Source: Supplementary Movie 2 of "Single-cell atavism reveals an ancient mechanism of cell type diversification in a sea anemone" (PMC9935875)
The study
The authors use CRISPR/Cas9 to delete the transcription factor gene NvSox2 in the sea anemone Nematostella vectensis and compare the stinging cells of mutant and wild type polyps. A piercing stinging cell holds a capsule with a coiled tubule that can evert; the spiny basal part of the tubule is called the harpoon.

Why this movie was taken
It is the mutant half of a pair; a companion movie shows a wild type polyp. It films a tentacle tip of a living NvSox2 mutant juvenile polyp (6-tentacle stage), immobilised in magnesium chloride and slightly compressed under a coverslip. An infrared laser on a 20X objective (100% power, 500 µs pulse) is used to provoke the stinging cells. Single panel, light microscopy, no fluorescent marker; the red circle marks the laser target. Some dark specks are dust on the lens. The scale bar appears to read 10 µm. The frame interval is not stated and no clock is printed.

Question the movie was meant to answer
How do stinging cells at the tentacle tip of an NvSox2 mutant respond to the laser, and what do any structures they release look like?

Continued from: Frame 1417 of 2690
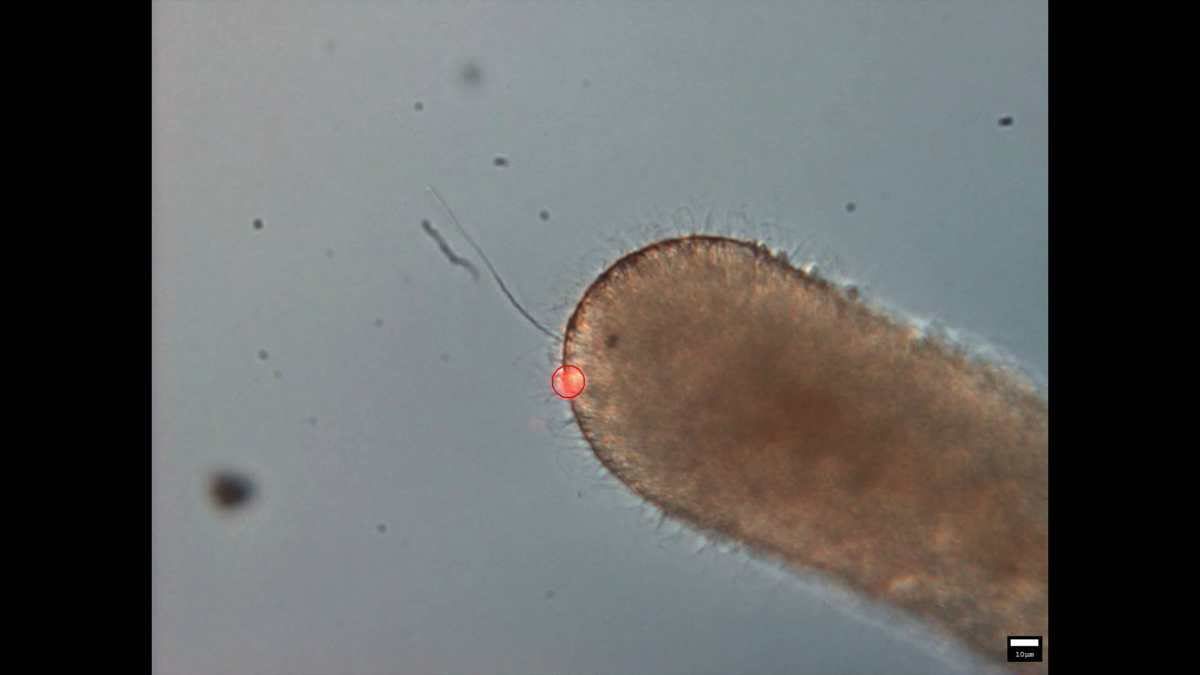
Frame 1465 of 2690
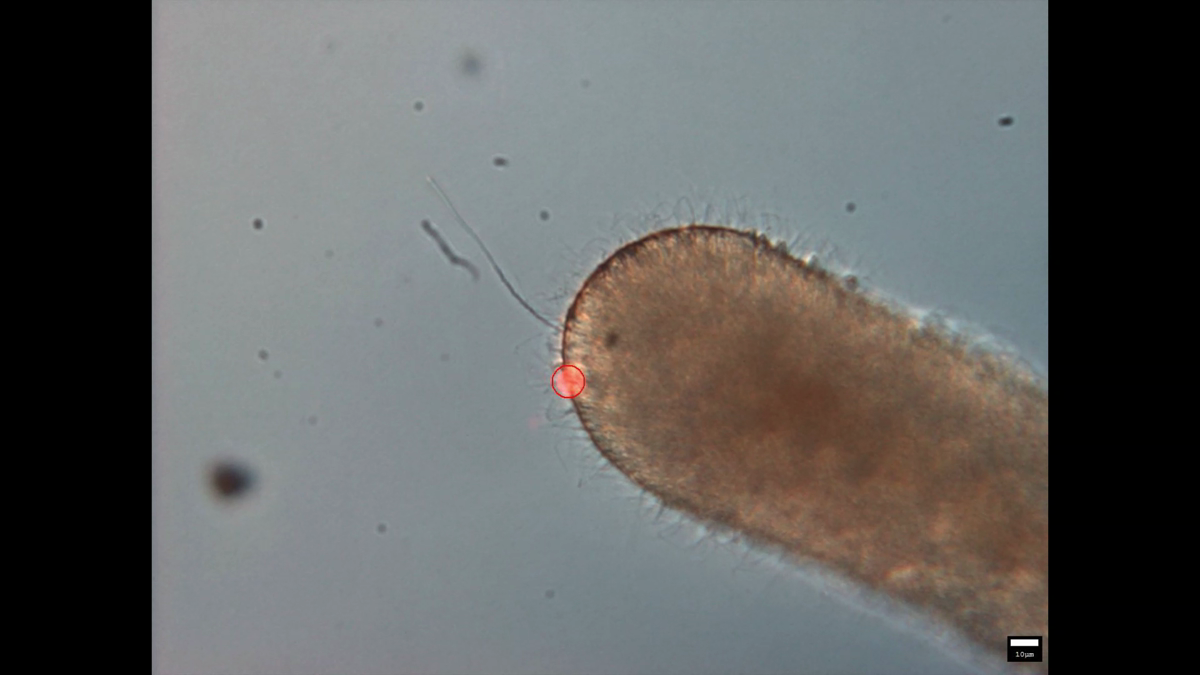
The targeted ectoderm stays quiet: no second tubule emerges, and its edge and surface projections look undamaged. The fired cnidocyte's tubule also neither lengthens nor retracts, staying at 70–75 µm, which suggests that its capsule has little pressure left to drive eversion.

The tentacle moves about 3.5 µm, spread over the whole interval and not in one jump. The blurred particles move by the same amount while the dust stays fixed, and the tentacle keeps its shape, so this is again passive displacement and not contraction. Slow repositioning or drift of the preparation could each cause it.

The tubule moves as one with the tissue, so it remains anchored in the ectoderm, with its inner stretch still darker than the rest. The spent cell now lies about 20 µm from the target, leaving different, probably undischarged ectoderm there. Without an identifiable pulse, its silence says nothing about whether those cells can fire.

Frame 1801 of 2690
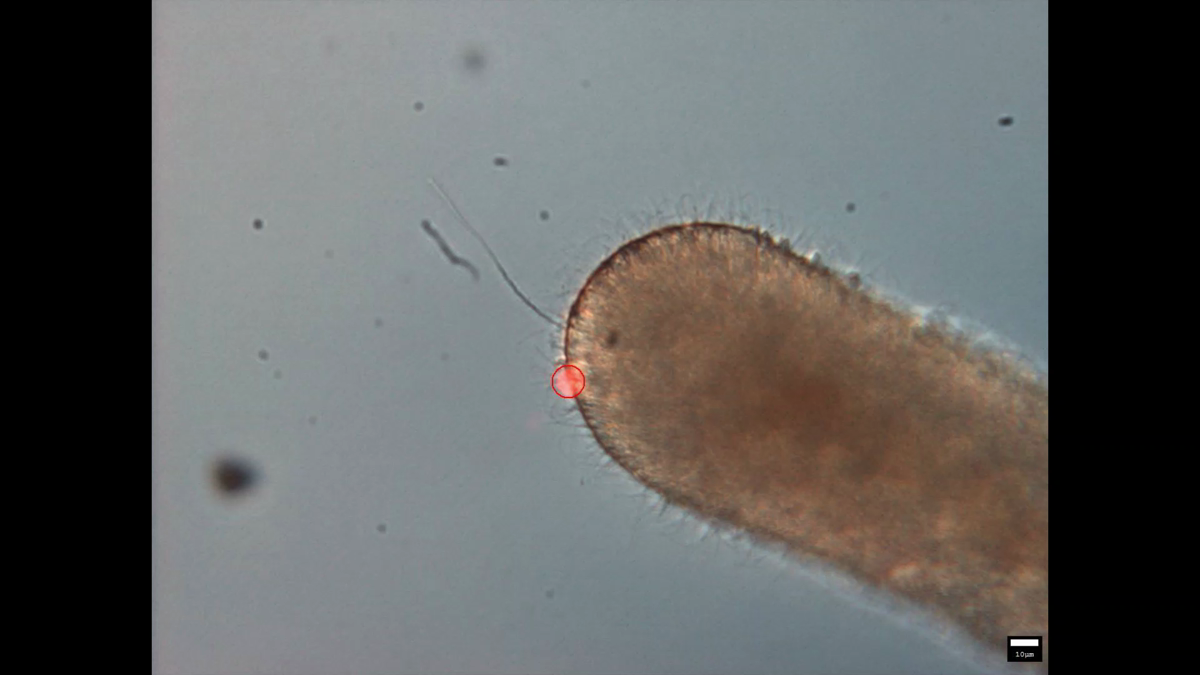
The targeted ectoderm remains unresponsive: no second tubule emerges over more than 300 frames, and its edge looks intact. The tentacle moves only about 2 µm, nearly all of it in the first third of the interval, and then holds still. The blurred particles move by a similar amount, so this is again passive displacement, probably the preparation settling after repositioning, with no sign of contraction.

The spent cnidocyte's tubule stays anchored and its base follows the tissue, but its free end hardly moves with it, and the outer half looks fainter. A flexible thread held only at its base would lag like this through drag in the water, or tilt slightly out of focus, so the 1–2 µm loss of visible span is not evidence of retraction. The inner 33 µm or so stays dark and ends in a sharp step to the fainter part; this could be a broader, possibly spiny base or a change in depth. Because no pulse can be identified, the quiet target still cannot be read as failure to fire.

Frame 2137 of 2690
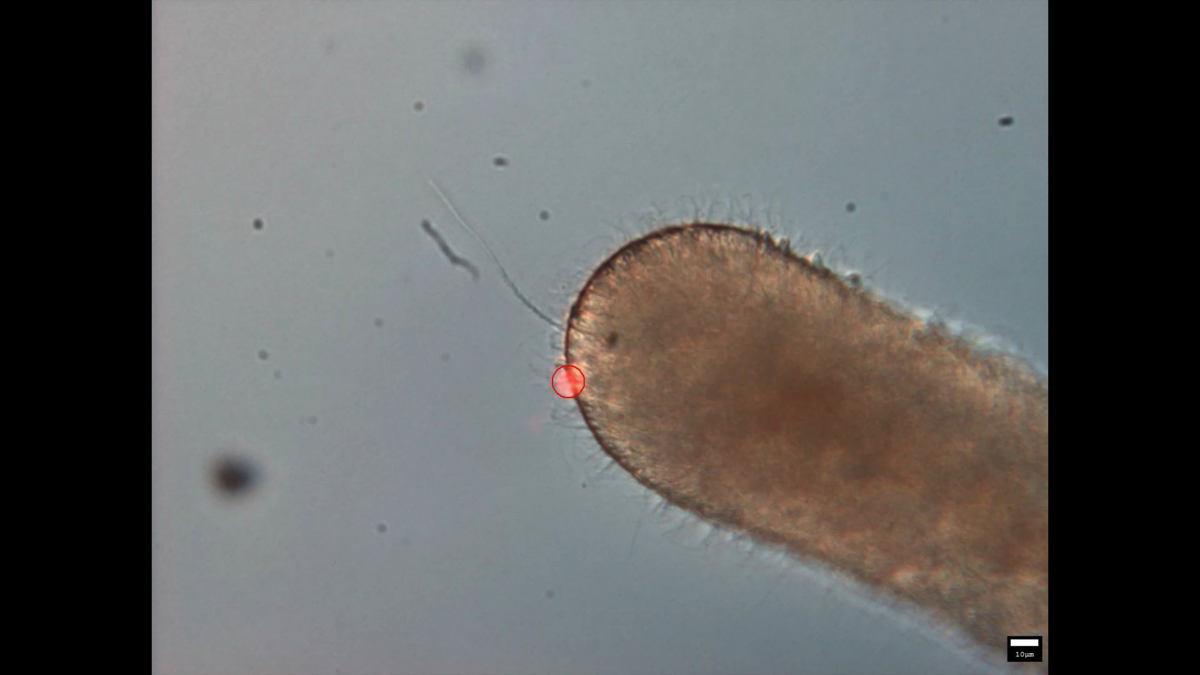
The stinging surface stays inactive over these 300-odd frames: the targeted ectoderm releases no second tubule, its edge looks intact, and the tentacle holds its place and shape.

The spent cnidocyte's tubule also keeps its base and free tip where they were, so it has neither extended nor retracted. The thread fades almost to a faint outline midway and then darkens again near the ectoderm, while the surface projections change sharpness too; this is a focus change and not tubule loss.

While out of focus, the inner stretch turns into a pale line like the outer part, which suggests that the outer thread simply lies at another depth. A slope through depth could then explain its faintness, and its projected span of 70–75 µm may slightly underestimate its length. The sharp step in darkness about 33 µm from the ectoderm returns with focus, however, and the outer part does not become equally dark at any focus shown, so a broader base leading into a thinner tubule is not excluded. Spines remain unresolved throughout.

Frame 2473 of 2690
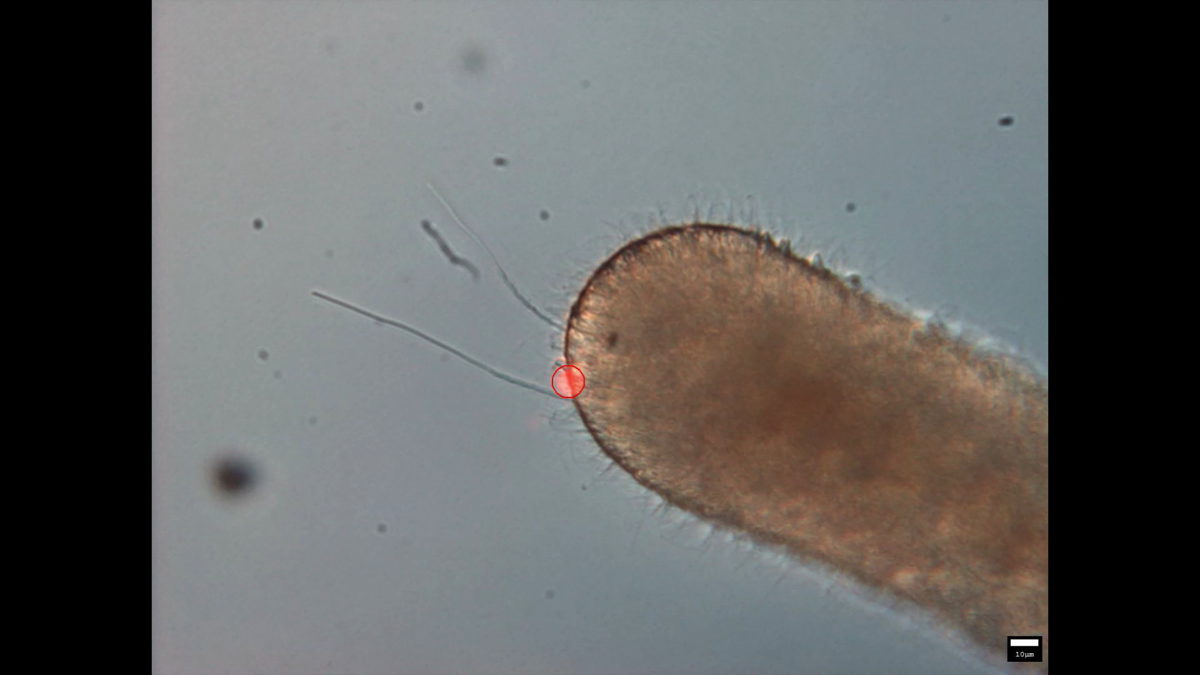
A second cnidocyte has fired at the laser target, in ectoderm that had stayed quiet, so discharge in this mutant is not a one-off and the earlier silence was not an inability to fire. Its tubule is still absent at frame 2216. About 28 µm is out ten frames later; it slows and stalls near 36 µm, then doubles to about 71 µm within ten frames (2256–2266). After that it advances in small steps separated by pauses, the longest around frames 2320–2400, to roughly 103 µm.

New length appears at the free end, while the stretch already out mostly keeps its path, again fitting eversion at the tip. The first tubule also stalled near 40 µm before surging. Both stalls fall at about the length of the spiny base of *Nematostella* mastigophores, 30–40 µm (PMC3145756), so the pause could mark the change from base to thinner tubule, but that is a guess.

This tubule is already longer than the first, which remains out about 20 µm away along the ectoderm. It looks evenly dark, with no distinct darker base, though the marker hides its attachment. The tentacle does not contract, and no neighbours visibly discharge.

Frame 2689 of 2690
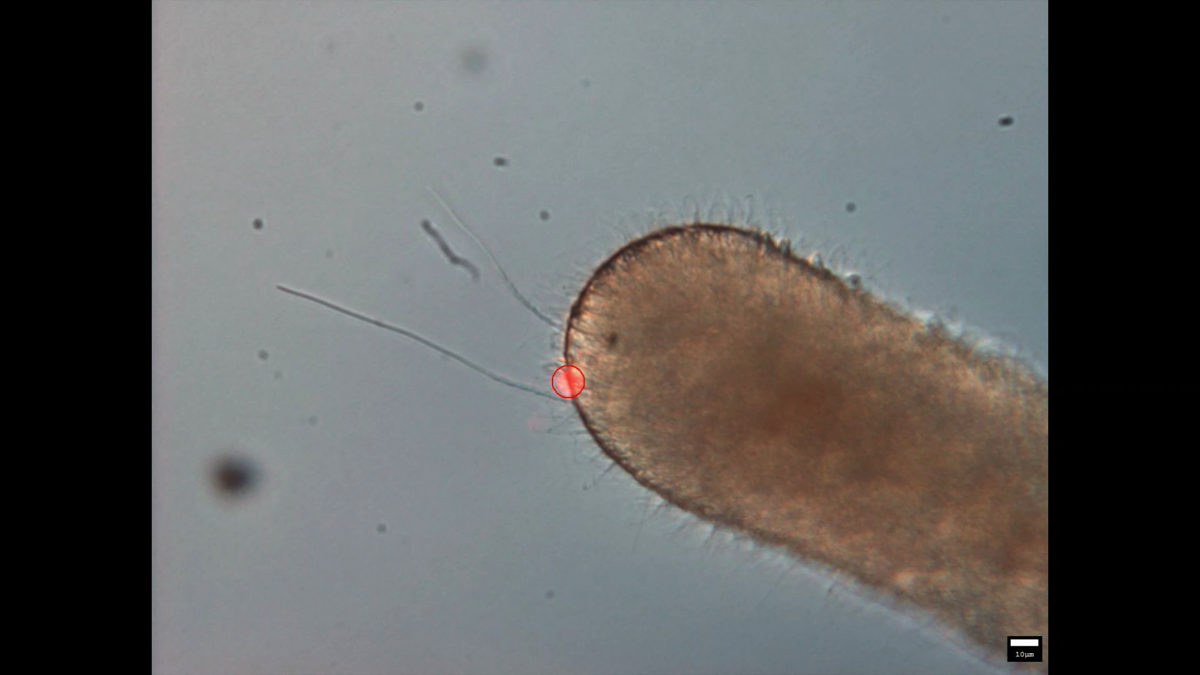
The second cnidocyte is still everting its tubule as the movie ends, again in steps. The free end holds, advances about 5 µm around frames 2515–2550, almost stalls for roughly a hundred frames, then advances about 7 µm more between about frames 2640 and 2681. This takes the thread from about 103 to nearly 116 µm, while the stretch already out keeps its path. Such stick-slip movement probably reflects weak residual capsule pressure repeatedly overcoming friction or twist in the uneverted tubule. With the last step so recent, this is a minimum length.

The first tubule stays anchored without extending, the tentacle holds its shape, and no third cell visibly fires. The second thread, traceable along the marker's edge to the ectoderm, is nearly as dark at its tip as near the cell and has no darker, broader basal stretch. Fine spines could still be unresolved. The mutant can therefore discharge long threads, but their capsule type cannot be read from shape alone: mastigophore and ensnaring tubules are both known to reach about 180 µm (PMC3145756).

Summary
The tentacle ectoderm carries cnidocytes, each known to hold a pressurised capsule that everts its coiled tubule when triggered. At frame 1 the mutant surface is intact and undischarged. Between frames 51 and 56 one cnidocyte fires at the laser target. Its tubule bursts out to about 27 µm, slows and stalls at about 40 µm, surges to nearly 60 µm by frame 336, steps to 72 µm by frame 590 and adds a last 5 µm between about frames 800 and 900. Later shifts (frames 1009–1801) carry the anchored tubule clear of an overlapping dust mark, showing a single thread of about 75 µm. These shifts are probably repositioning: the tentacle does not contract, as expected in magnesium chloride. The new target stays quiet until, just after frame 2216, a second cnidocyte fires there, about 20 µm from the first. Its tubule stalls near 36 µm, surges to about 71 µm by frame 2266, then lengthens in steps to about 116 µm by frame 2689, possibly unfinished. Neither tubule retracts. No clock is given, so real speeds are unknown.

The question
Partly answered. Cnidocytes at this mutant's tentacle tip can discharge, and each visible response is local: one tubule at the target, without visible firing by neighbours (frames 56–336 and 2221–2473). The published description of the movie calls the discharging cells large piercing cells (nematocytes); the frames alone do not identify them. Both released structures are long single threads anchored in the ectoderm. Whether they carry a harpoon is unresolved. In the companion wild type movie several threads have a darker, broader basal stretch of roughly 20 µm that ends abruptly. The first mutant tubule also has a dark inner stretch, about 33 µm, with a sharp end, but tilt out of focus could contribute. The second is nearly evenly dark along its length, with no such stretch. The wild type polyp also releases several threads together, some beyond 140 µm, where the mutant releases one at a time. With one polyp of each genotype, different laser positions and no timed pulses, this cannot establish NvSox2's effect. Laser causation is inferred from position.

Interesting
1. Both tubules burst out, stall at about 36–40 µm, and then surge (frames 56–336 and 2221–2266). Discharge in *Nematostella* is known to pass from shaft ejection and eversion to tubule eversion (PMC9205923), and mastigophores have a 30–40 µm spiny base (PMC3145756), so the stall could mark the hand-over from base to tubule. The shared stall is clear; its cause is a guess. High-speed imaging with labelled shafts in both genotypes would test it.

2. The tubules differ in length: about 75 µm, stopped, against at least 116 µm, and some wild type threads are longer still. Mastigophore tubules reach about 180 µm and basitrichous ones 90–110 µm (PMC3145756), so the first is probably incompletely everted. Low capsule pressure, a different capsule type or chance could explain this. Imaging each fired capsule for uneverted tubule would separate these.

3. The two mutant threads do not look alike: one darkens sharply toward its base, the other does not. They could come from different capsule types, or lie at different depths. Confidence is low. Electron microscopy of the discharged bases would show whether spines are present.

